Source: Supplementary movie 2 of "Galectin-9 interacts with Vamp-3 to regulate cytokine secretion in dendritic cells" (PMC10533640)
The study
The authors use siRNA to deplete galectin-9, a sugar-binding protein also found inside cells, in human monocyte-derived dendritic cells, and test whether this affects how cytokines are transported and secreted.

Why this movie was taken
It follows a cytokine in a living cell after a synchronised release (RUSH system). TNFα tagged with GFP (green) is held in the endoplasmic reticulum by a streptavidin-KDEL hook until biotin frees it. This cell received galectin-9 siRNA; the companion Supplementary movie 1 shows the control. Cells were treated with LPS after transfection with the construct, and GFP-positive cells were sorted before imaging. Biotin was added immediately before imaging. Widefield epifluorescence, 63x oil objective, one image per minute for 1 h; the printed clock (read as h:min) runs from 00:01 to 01:00. The processing included image registration and correction for photobleaching. There is no organelle or nuclear marker. Scale bar probably 10 µm (given for the matching figure, not for the movie itself).

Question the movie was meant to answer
How does the distribution of TNFα-GFP in a galectin-9-depleted dendritic cell change, if at all, during the hour after biotin is added?

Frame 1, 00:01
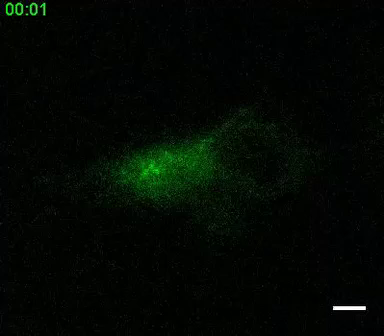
This human dendritic cell, matured with LPS, makes TNFα as a membrane-spanning precursor. Normally the precursor folds in the endoplasmic reticulum (ER), leaves in COPII carriers, passes through the Golgi and travels on, in macrophages by way of recycling endosomes [PMC3578815], to the plasma membrane, where the protease TACE (ADAM17) can shed it as soluble cytokine. Here the streptavidin-KDEL hook has held TNFα-GFP in the ER, and biotin has just been added to compete it off, so the cargo should start its journey as one wave. In other cell types, RUSH cargo of this kind typically gathers in the Golgi within about 10 to 20 minutes and then disperses in post-Golgi carriers. The experiment asks whether that route still works when galectin-9 is depleted.

At one minute most TNFα-GFP is still spread through the elongated cell body, and fainter signal reaches into thin extensions and a veil-like end, as expected for cargo retained in an ER network. The veil surrounds a dim oval about 16 by 14 µm, the only nucleus-sized gap in the cargo. It may therefore be the nucleus ringed by thin cytoplasm rather than an empty membrane sheet, though no nuclear marker confirms this. One compact, irregular cluster already stands out in the cell body. It is probably too early to be a released wave; it may be cargo that leaked past the hook into the Golgi, or dense ER in a thicker region, which widefield imaging cannot separate without an organelle marker.

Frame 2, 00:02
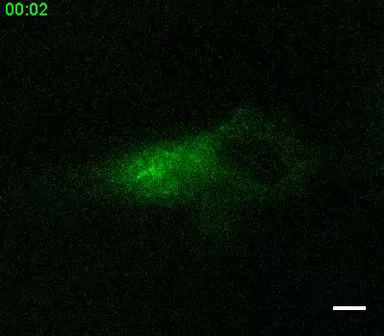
TNFα-GFP has not clearly left the ER yet: the cargo still fills the cell body and reaches faintly into the extensions and the veil-like margin. Biotin crosses membranes quickly and probably has begun to free the cargo from its hook, but freed molecules must still diffuse to ER exit sites and be packed into COPII carriers, so little net transfer is expected by two minutes.

The compact cluster stays in the same part of the cell body, now drawn out at one end into a short streak, while the surrounding signal looks more mottled. Its persistence favours an existing structure, such as Golgi holding leaked cargo or a dense ER region, over a passing carrier. The mottling could be cargo starting to gather at exit sites, but a small focus shift would look similar. The whole field, background included, is slightly brighter, so the fuller outline of the margin is not evidence that TNFα has arrived there.

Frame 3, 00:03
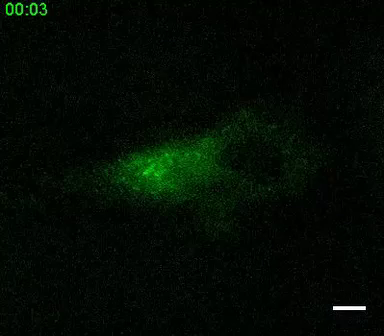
TNFα-GFP still sits mostly in the ER-like pool that fills the cell body, so no clear wave of cargo has left by three minutes. This is no sign of a defect from galectin-9 depletion: freed cargo still has to be collected at ER exit sites, and in other RUSH cells a strong Golgi signal usually takes longer than this.

The compact cluster persists in the same region, but its single streak has given way to a few short, closely packed elements. Lasting for three frames while changing its fine shape, it fits a Golgi-like membrane system holding leaked or early-arriving cargo, though folded ER or a small focus change could look the same. The cluster has not clearly gained signal at the expense of its surroundings, which real ER-to-Golgi transfer should produce. The mottling noted at two minutes has not sharpened into distinct puncta, so it remains weak evidence for cargo gathering at exit sites.

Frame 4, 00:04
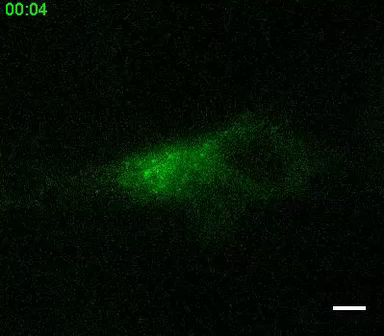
TNFα-GFP may now be starting to gather at ER exit sites or in the ER-Golgi intermediate compartment, because several small foci stand out from the ER-like pool. The compact cluster has loosened into separate spots spread over the same side of the cell body, and two more spots appear near the base of the process that leads into the veil-like margin. Scattered foci like these are what COPII-dependent collection of freed cargo would produce, and in other RUSH cells they often precede a strong Golgi signal. A small focus change could also bring different parts of a Golgi or ER network into view, and one frame cannot exclude that.

The diffuse pool has not visibly drained, so any export is still small. The loosening weakens my earlier reading of the cluster as one stable Golgi-like structure. The veil and its supporting process have shifted slightly, probably through ordinary dendritic-cell motility; their faint signal does not show that TNFα has reached the surface.

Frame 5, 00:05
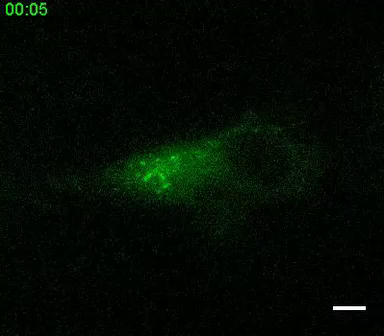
TNFα-GFP is now concentrating in distinct membrane structures, which is the clearest sign so far that freed cargo is leaving the ER. Where the cluster had loosened into spots, two short, bright rods now meet in an arch, with separate foci beside them toward the upper edge of the cell body. Elongated, closely grouped elements like these suggest cargo filling Golgi ribbon segments or tubular ER-Golgi intermediates, and five minutes is plausible for the first arrivals in RUSH cells.

The diffuse ER-like pool has not measurably drained: once the changing background is allowed for, the pool on the veil side holds as large a share of the cargo as a minute earlier. Any transfer is therefore still small, and better focus could also sharpen the rods, so another frame or two is needed to show real accumulation. The two spots at the base of the process have blurred into softer patches, so they were probably transient or moved out of focus. If the rods last, galectin-9 depletion has not blocked the first step of export. In the companion control cell comparable bright elements emerge at about 7 to 9 minutes, so this cell shows no obvious delay at this step, although one cell of each kind cannot establish a rate.

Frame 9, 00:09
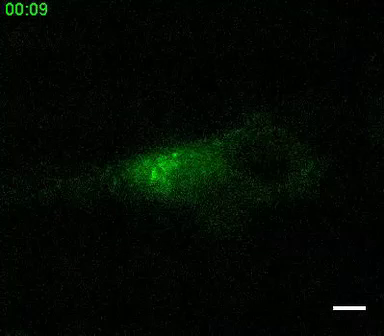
TNFα-GFP is probably still moving from scattered early structures into one Golgi-like region, but as a gradual consolidation rather than a sharp wave. The two rods seen at five minutes did not simply fill up. The membranes holding the cargo rearranged from minute to minute, passing through a looped form around seven minutes, and now form a more continuous bright patch with a short, thick element inside it. Several outlying foci have blended into this patch, as expected if ER-Golgi intermediates carry cargo inward and merge with the Golgi, although focus shifts could contribute. One focus near the upper edge of the cell body has persisted, so it is more likely a stable compartment than a passing carrier.

The Golgi-like region's share of the cell-body signal has risen only slightly, from about 35 to 38%, and the ER-like pool toward the veil keeps its share, so most cargo is still diffuse. My request at five minutes for steady accumulation in the rods is therefore not met; the region persists, not the individual rods. Export appears under way without galectin-9, with no visible post-Golgi wave or surface arrival.

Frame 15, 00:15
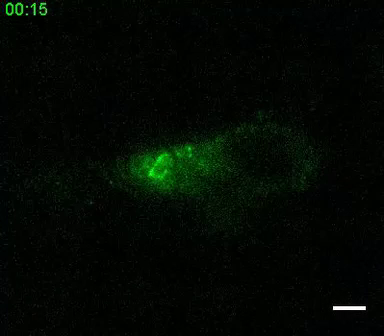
TNFα-GFP has now concentrated in a steadier Golgi-like compartment, meeting the test the changing rods failed at five minutes. From about 11 to 12 minutes the patch opens into a loop roughly 5 to 8 µm long, which keeps its place and general form through 15 minutes. A Golgi ribbon curled around the centrosome could look like this, though there is no marker to confirm it. The region around the loop now holds about 42% of the cell-body signal, up from about 35% at five minutes, which supports ER-to-Golgi transfer. The diffuse pool on the veil side dims only in step with the whole cell, so draining is slow and much cargo is still in the ER or spread too finely to resolve.

A chain of foci along the upper edge of the cell body extends toward the veil and ends as a small cluster separated from the loop. These foci could be outlying Golgi segments, ER-Golgi intermediates, endosomes or early post-Golgi carriers; the chain's net spread of a few micrometres over minutes is slow for motor-driven carriers. ER exit and Golgi-like accumulation therefore proceed in this siRNA-treated cell, with no clear surface delivery yet.

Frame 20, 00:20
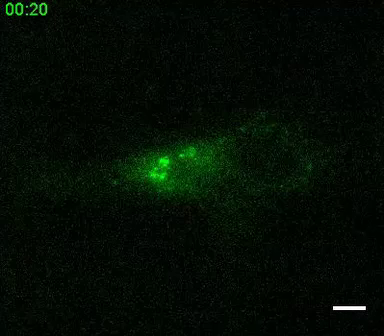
TNFα-GFP stays in the Golgi-like compartment, and no export wave follows between 15 and 20 minutes. The loop keeps its position and roughly its size while its parts change: it blurs at 17 minutes, closes again at 19, and at 20 looks like a thick upper element above a beaded lower arc. Because the ring re-forms, this is not lasting fragmentation. Cargo shifting among linked cisternae, or a curved ribbon tilting through focus, could explain it. The companion control cell is also still full at 20 minutes, so the lack of emptying here is not yet unusual.

The chain of foci near the upper cell edge has not advanced toward the veil. It has drawn together into a rounded patch with a small spot beside it, so it is more likely an outlying Golgi element or endosome than departing carriers.

The diffuse pool shows no clear further draining, so ER exit may have slowed or be balanced by onward traffic. A few small foci now stand out on the veil's rim: one near its base holds its place from 18 minutes, and another appears on the far rim at 20. They could be vesicles or membrane patches that have received TNFα, but one image per minute shows no carrier reaching them.

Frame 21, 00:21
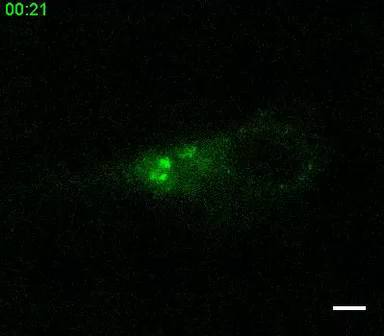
TNFα-GFP remains in the same Golgi-like compartment, with no sign of onward export in this minute. The thick upper element and the lower arc keep their places and stay bright. The arc's beads have merged into two short blocks and its links to the upper element are fainter, so the loop now looks like separate pieces. Cargo could be redistributing among neighbouring cisternae, but the loop has blurred and re-formed before, so one frame does not show that the Golgi is breaking up.

Near the upper cell edge, the rounded patch and its small companion now form one irregular, elongated patch in the same place. That supports a resident compartment, such as an outlying Golgi element or endosome, over departing carriers.

The focus on the veil's far rim stays exactly where it appeared at 20 minutes and stands out more sharply, so it is a real structure holding TNFα and not image noise. Whether its cargo is recent or was only now brought into focus cannot be told. The cell body's outline looks crisper, but a slight focus or background change could do this, so it is not evidence of further ER draining.

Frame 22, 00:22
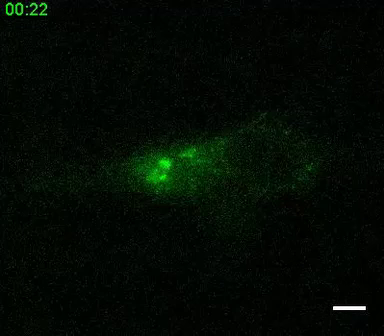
TNFα-GFP stays in the same Golgi-like compartment, with no export wave in this minute. The thick upper element is unchanged in place and brightness. In the lower arc, the block nearer the veil stays compact, while its neighbour has softened into a diffuse patch that reaches back toward the upper element. The pieces are therefore less separate than at 21 minutes, which further weakens any reading of Golgi break-up. Cargo could be spreading through linked cisternae, or one end of a tilted ribbon could be leaving focus; no carriers are seen leaving it.

The elongated patch near the upper cell edge persists, again favouring a resident compartment. The cell body's margin has blurred and the haze around it is broader, so the crisp outline at 21 minutes was probably a focus or background fluctuation. The focus on the veil's far rim is present for a third minute in nearly the same place. It is thus a lasting pool of TNFα at the cell's edge, in a peripheral vesicle or the membrane itself, but no carrier was seen bringing it there.

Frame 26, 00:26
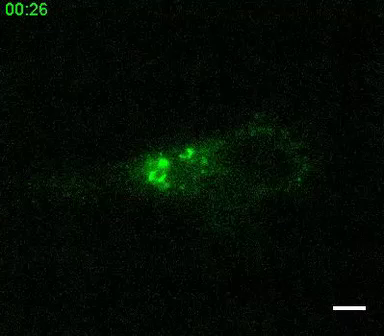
TNFα-GFP is still accumulating in the Golgi-like elements, which now look stable. By 23 minutes the softened lower arc has returned as a curved, nearly closed structure beneath the thick upper element, and both keep their places through 26 minutes. Recovery within one minute means the softening at 22 minutes was probably defocus, not cargo spreading between cisternae. The lower arc and the upper-edge patch each hold roughly a fifth more signal than at 21 to 22 minutes, while the diffuse pool's share falls slightly, so late cargo seems to be arriving. The upper-edge patch holds its position, as a bright spot with a short tail, supporting a resident compartment.

Several fainter foci lie outside these structures, below the loop and on the veil side of the upper patch. They could be early post-Golgi carriers, endosomes or late ER-derived intermediates; they change from minute to minute and show no consistent outward path.

The veil's rim now carries several foci. One on the far rim brightens steadily from 23 to 26 minutes and moves inward with the rim, which has begun to draw back. Some TNFα is therefore held at or just under the cell's edge. Better focus contributes to its clarity, and no carrier is seen feeding it, so fresh surface delivery is possible but unproven.

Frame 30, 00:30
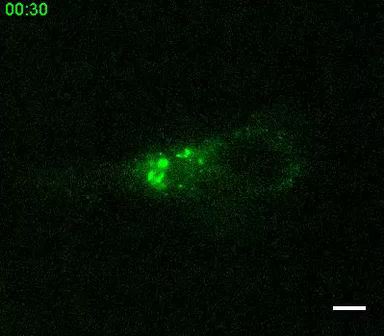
TNFα-GFP still sits mainly in the Golgi-like compartment half an hour after biotin, with no detectable net emptying. The thick upper element and the curved arc beneath it keep their places and remain bright, while the arc's fine shape flickers. Cargo may be held up there, or slow exit may be balanced by late arrivals from the remaining diffuse ER-like pool. In the companion control cell the bright elements have already lost roughly 40% of their peak signal by this time, so the two cells are starting to differ, although one cell of each kind cannot tie this to galectin-9.

The upper-edge patch also stays put with its short tail. The focus on its veil side persists and now looks more compact, so it is probably a small endosome or outlying Golgi element. A sharper spot below the loop appears only at 30 minutes and could be a carrier or a focus effect.

The veil's far margin has drawn back by roughly 3 µm, probably through normal cell motility. A distinct focus on it moves inward with the rim in every minute, so it is carried by that margin; no carrier is seen travelling to it.

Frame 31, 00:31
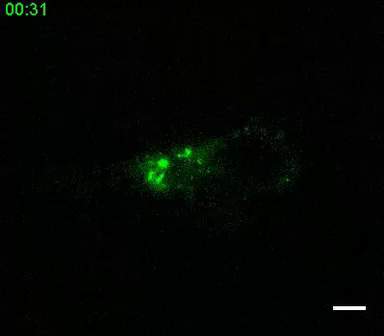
TNFα-GFP stays in the Golgi-like compartment, with no export wave in this minute. The thick upper element keeps its place and brightness, and the arc beneath it now resolves into two short bars above a softer base, within its usual flicker.

The spot below the loop at 30 minutes is gone. A carrier could have moved off or fused within a minute, but a focus change would look the same, so it is not evidence of export. The focus on the veil side of the upper-edge patch has softened in place, while the patch itself remains as a round body linked to a small spot, still fitting a resident compartment.

The diffuse pool and veil look dimmer, but the empty background darkened too, so this shows neither ER draining nor cargo loss. A faint spot stands out on the veil's far rim, where one was seen before; no carrier is seen arriving, so surface delivery remains unproven.

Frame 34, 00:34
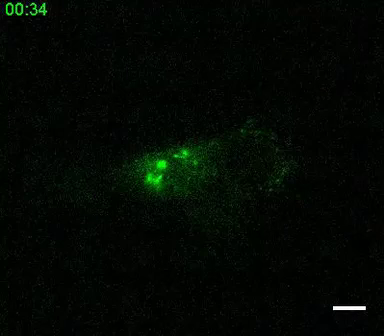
TNFα-GFP stays in the same Golgi-like compartment through 34 minutes, with no export wave and no visible emptying. The thick upper element holds its place and brightness. The arc beneath it blurs at 32 minutes and returns as two short pieces joined in a V, with a weaker base. The upper-edge patch blurs in the same minute and recovers its round body and tail, so a shared focus shift explains this better than cargo moving in both structures at once.

The focus on the veil side of that patch also reappears in place and is compact again by 34 minutes. Its repeated return supports a small resident endosome or outlying Golgi element over a departing carrier.

The veil is retracting at its fastest, about 1 µm per minute, so its far rim moves roughly 3 µm closer to the cell body in these three minutes. The focus on that rim stays with it throughout, and a second one is visible beside it. TNFα is therefore lastingly associated with this edge, in its membrane or in vesicles attached to it, but no carrier is seen arriving.

The diffuse cell-body signal looks fuller, but the background rose too; cargo has not demonstrably returned to the ER or spread to the surface.

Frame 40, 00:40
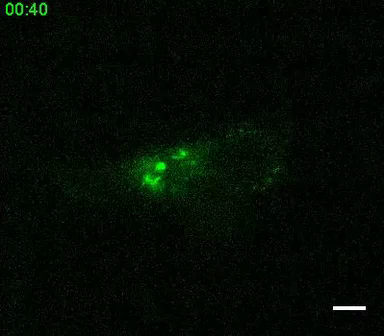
TNFα-GFP remains held in the Golgi-like compartment at 40 minutes, with no visible emptying or export wave. The thick upper element stays compact and bright, and the V beneath it persists throughout, only broadening and gaining a fine branch at the end. In the companion control cell, the bright elements filled by about 15 to 20 minutes and have almost completely dispersed by 40. Post-Golgi exit is therefore visibly slower here, or late arrivals from the ER-like pool keep the compartment filled. This is the direction expected if galectin-9 helps TNFα leave the Golgi, but it rests on one cell of each kind.

The upper-edge patch keeps its place and tail, while the small focus on its veil side softens without moving off, again not behaving like a departing carrier.

The veil's far rim draws back by roughly another 2 µm and then nearly stops, about 10 µm from where it was at 20 minutes. The dim oval's edge beside the cell body has shifted the same way, which suggests that a body such as the nucleus moved with the rim. Two foci stay on the far rim as it moves, and another stays near the veil's base. They mark TNFα at or near the cell's edge, but no carrier is seen feeding them, so fresh surface delivery remains unproven.

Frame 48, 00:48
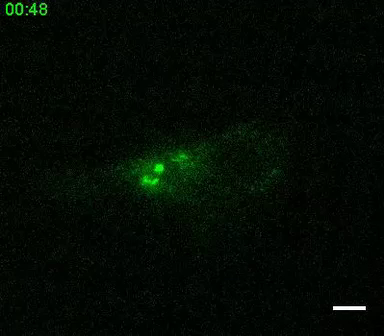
TNFα-GFP still sits mainly in the Golgi-like compartment at 48 minutes, with no clear emptying of any element. The smaller upper-edge patch changes most: its round body is bright at 40 to 41 minutes, loses its bright peak gradually from about 43, and ends as a dimmer, flatter streak. Yet the signal summed over the patch and its surroundings is nearly unchanged, so its cargo has spread locally or the patch has tilted or sunk out of focus; it has not visibly been drained. The focus on its veil side becomes hard to separate from the surrounding haze.

The thick upper element keeps its size and brightness. The V beneath it loses its fine branch by about 44 minutes and flattens into two joined short pieces, more like ribbon remodelling or tilting than emptying. In the companion control cell no bright elements remain by this time.

The veil has stopped retracting, and its far rim keeps two to four foci in fixed places through about 47 minutes, the brightest peaking at 43, before they soften at 48. TNFα is therefore held at this edge for many minutes, in peripheral vesicles or the membrane, but it does not build up steadily; shedding by TACE could hide modest delivery.

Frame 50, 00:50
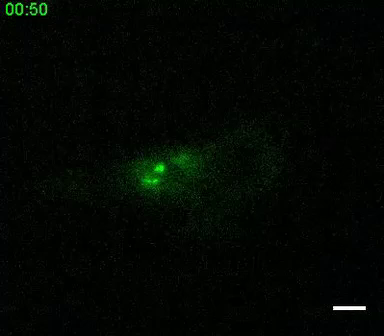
TNFα-GFP stays concentrated in the two main Golgi-like elements, while finer structures elsewhere in the cell lose their sharpness together. The upper-edge patch's flattened streak softens at 49 minutes and by 50 is a broad haze in the same place. The foci on the veil's far rim, visible for almost half an hour, all fade out at 49 minutes. Structures on opposite sides of the cell blurring in the same minute point to a focus shift rather than to cargo leaving each of them at once. The thick upper element keeps its width; it may lie at a different depth, so it does not exclude this.

The V continues to flatten into a thin, two-part bar that looks somewhat dimmer. This could be modest cargo loss, a ribbon turning, or the same loss of focus, and two minutes cannot separate them.

A faint, broad sheet of the cell below the cell body has been present since the start and is no brighter now, so it shows no spread of TNFα. With the rim foci no longer resolved, surface delivery cannot be judged from these frames and remains unproven.

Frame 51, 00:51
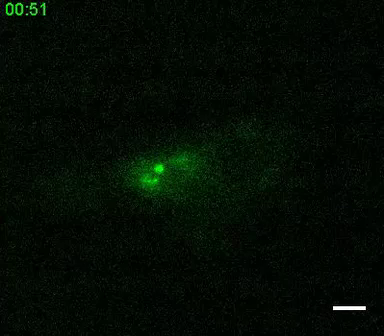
TNFα-GFP stays in the two main Golgi-like elements at 51 minutes, with no visible export. The thick upper element keeps its place and brightness and looks rounder. The thin bar beneath it bends up at its ends into a shallow cup and gains a soft halo. This partial return of the V favours a ribbon flexing or tilting through focus, and weakens the idea at 50 minutes that the flattened bar was losing cargo.

The upper-edge patch is still a haze, but it is drawn out again into a vague streak pointing toward the thick element. Its cargo has therefore stayed local, and a compartment drifting out of focus explains this at least as well as dispersal into vesicles.

The background rose across the field, so the fuller haze around the cell body does not show TNFα spreading outward. A faint patch appears on the upper part of the veil, but with no carrier seen arriving, one frame cannot establish delivery there.

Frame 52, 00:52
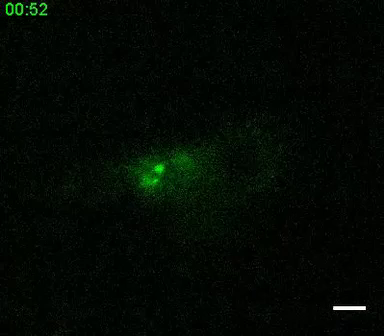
TNFα-GFP stays in the two Golgi-like elements at 52 minutes, with no visible export. The thick upper element keeps its place but looks slightly less round and crisp. The shallow cup beneath it keeps a short, bright bar at its veil-side end, while the rest softens into a diffuse patch reaching back toward the upper element. The same half softened this way at 22 minutes and recovered within a minute, so one end of a tilted ribbon leaving focus is more likely than cargo loss or dispersal into vesicles.

The upper-edge patch loses its vague streak and becomes a rounded haze in the same place. Its cargo remains local, but whether it sits in an out-of-focus compartment or in small vesicles is still unresolved.

The faint patch on the upper veil at 51 minutes does not persist as a distinct focus. Only a weak, diffuse outline of the veil remains, so that patch gives no support for surface delivery.

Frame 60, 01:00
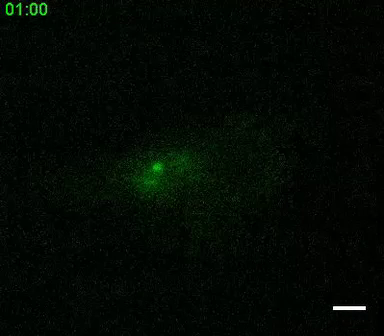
TNFα-GFP is losing its compact Golgi-like pattern in the image, but one concentrated element survives to the end of the hour. The bar in the lower cup shrinks to a weak spot by 53 to 54 minutes, then blurs into a soft patch that stays in place through 60. Unlike at 22 minutes, it does not recover, so my 52-minute comparison with that brief defocus no longer holds. The veil's rim and the margin of its dim oval blur as well, so slow focus drift probably explains much of this. Some cargo may also be leaving: the thick upper element loses about a third of its brightness without widening, and the cell-body signal falls by about a fifth. Incomplete bleaching correction could do the same.

No carrier is seen leaving, and the veil no longer shows distinct foci. Over the hour, this galectin-9-depleted cell visibly moves TNFα out of the ER into a Golgi-like compartment and keeps much of it there past 48 minutes. The companion control cell fills its Golgi-like elements at a similar time but has nearly emptied them by 40. Retention is therefore longer here, consistent with slower post-Golgi exit without galectin-9, though one cell of each kind cannot prove the cause.

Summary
The streptavidin-KDEL hook holds TNFα-GFP in the ER until biotin frees it. COPII carriers can then take it to the Golgi, and post-Golgi carriers to the plasma membrane, where TACE can shed it. At 1 minute TNFα mostly filled the ER-like pool of the cell body, with one cluster already present. Between about 4 and 9 minutes it gathered into changing foci, rods and a patch. By 11 to 15 minutes it occupied a Golgi-like loop, whose region rose from about 35 to 42% of the cell-body signal. From about 20 to 48 minutes two main elements and a smaller upper-edge patch stayed loaded, changing shape more than emptying. From about 18 to 20 minutes small foci stood out on the rim of the veil, and they moved with that rim as it drew back about 10 µm by 40 minutes. From 49 minutes the rim foci, the patch and then the lower element blurred, probably largely through focus drift, leaving one compact, dimmer element and haze at 60. No carrier could be followed outward.

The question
In this galectin-9-siRNA cell, TNFα-GFP changes from a mainly diffuse, ER-like distribution (00:01) to a patch (00:09) and then to distinct Golgi-like elements (00:26), so depletion did not abolish ER exit. The elements remain loaded at 00:40 and 00:48. In the companion control cell, bright elements emerge at about 7 to 9 minutes, peak at about 15 to 25, have lost about 40% of their signal by 30 and are almost gone by 40. The two cells therefore differ mainly after Golgi filling, which fits slower Golgi exit without galectin-9; slow ER draining that refills the Golgi is another explanation. Surface delivery is unproven: the rim foci show TNFα at the cell's edge, but their supply is not seen and shedding could hide modest delivery. One cell of each kind, without organelle markers or a knockdown readout, cannot establish the cause. The whole field also drops in brightness at 31 minutes, so absolute signal before and after should not be compared.

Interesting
First, the Golgi-like elements stay filled long after the control cell has emptied. Confidence is high for the difference between these two cells, low for galectin-9 as its cause. Many cells per condition, with GM130 and TGN46 markers and a galectin-9 rescue, would test it.

Second, a cluster at 1 minute lies about where the Golgi-like elements later form. The control cell also has foci at 1 minute, so this is probably not due to galectin-9 loss. TNFα may leak past the hook, perhaps when LPS raises secretory load. Confidence is moderate for the overlap and low for leakage. Imaging without biotin, with and without LPS, would test it.

Third, the veil draws back about 10 µm between about 20 and 40 minutes, carrying lasting TNFα foci on its rim. The dim oval it surrounds, about 16 by 14 µm at first, also shifts toward the cell body and may be the nucleus. Confidence is high for the retraction and the foci, moderate for the nucleus, and low for whether the foci are surface membrane or peripheral endosomes. A nuclear dye, a Rab11 marker and surface anti-GFP staining without permeabilisation, with and without a TACE inhibitor, would distinguish these.

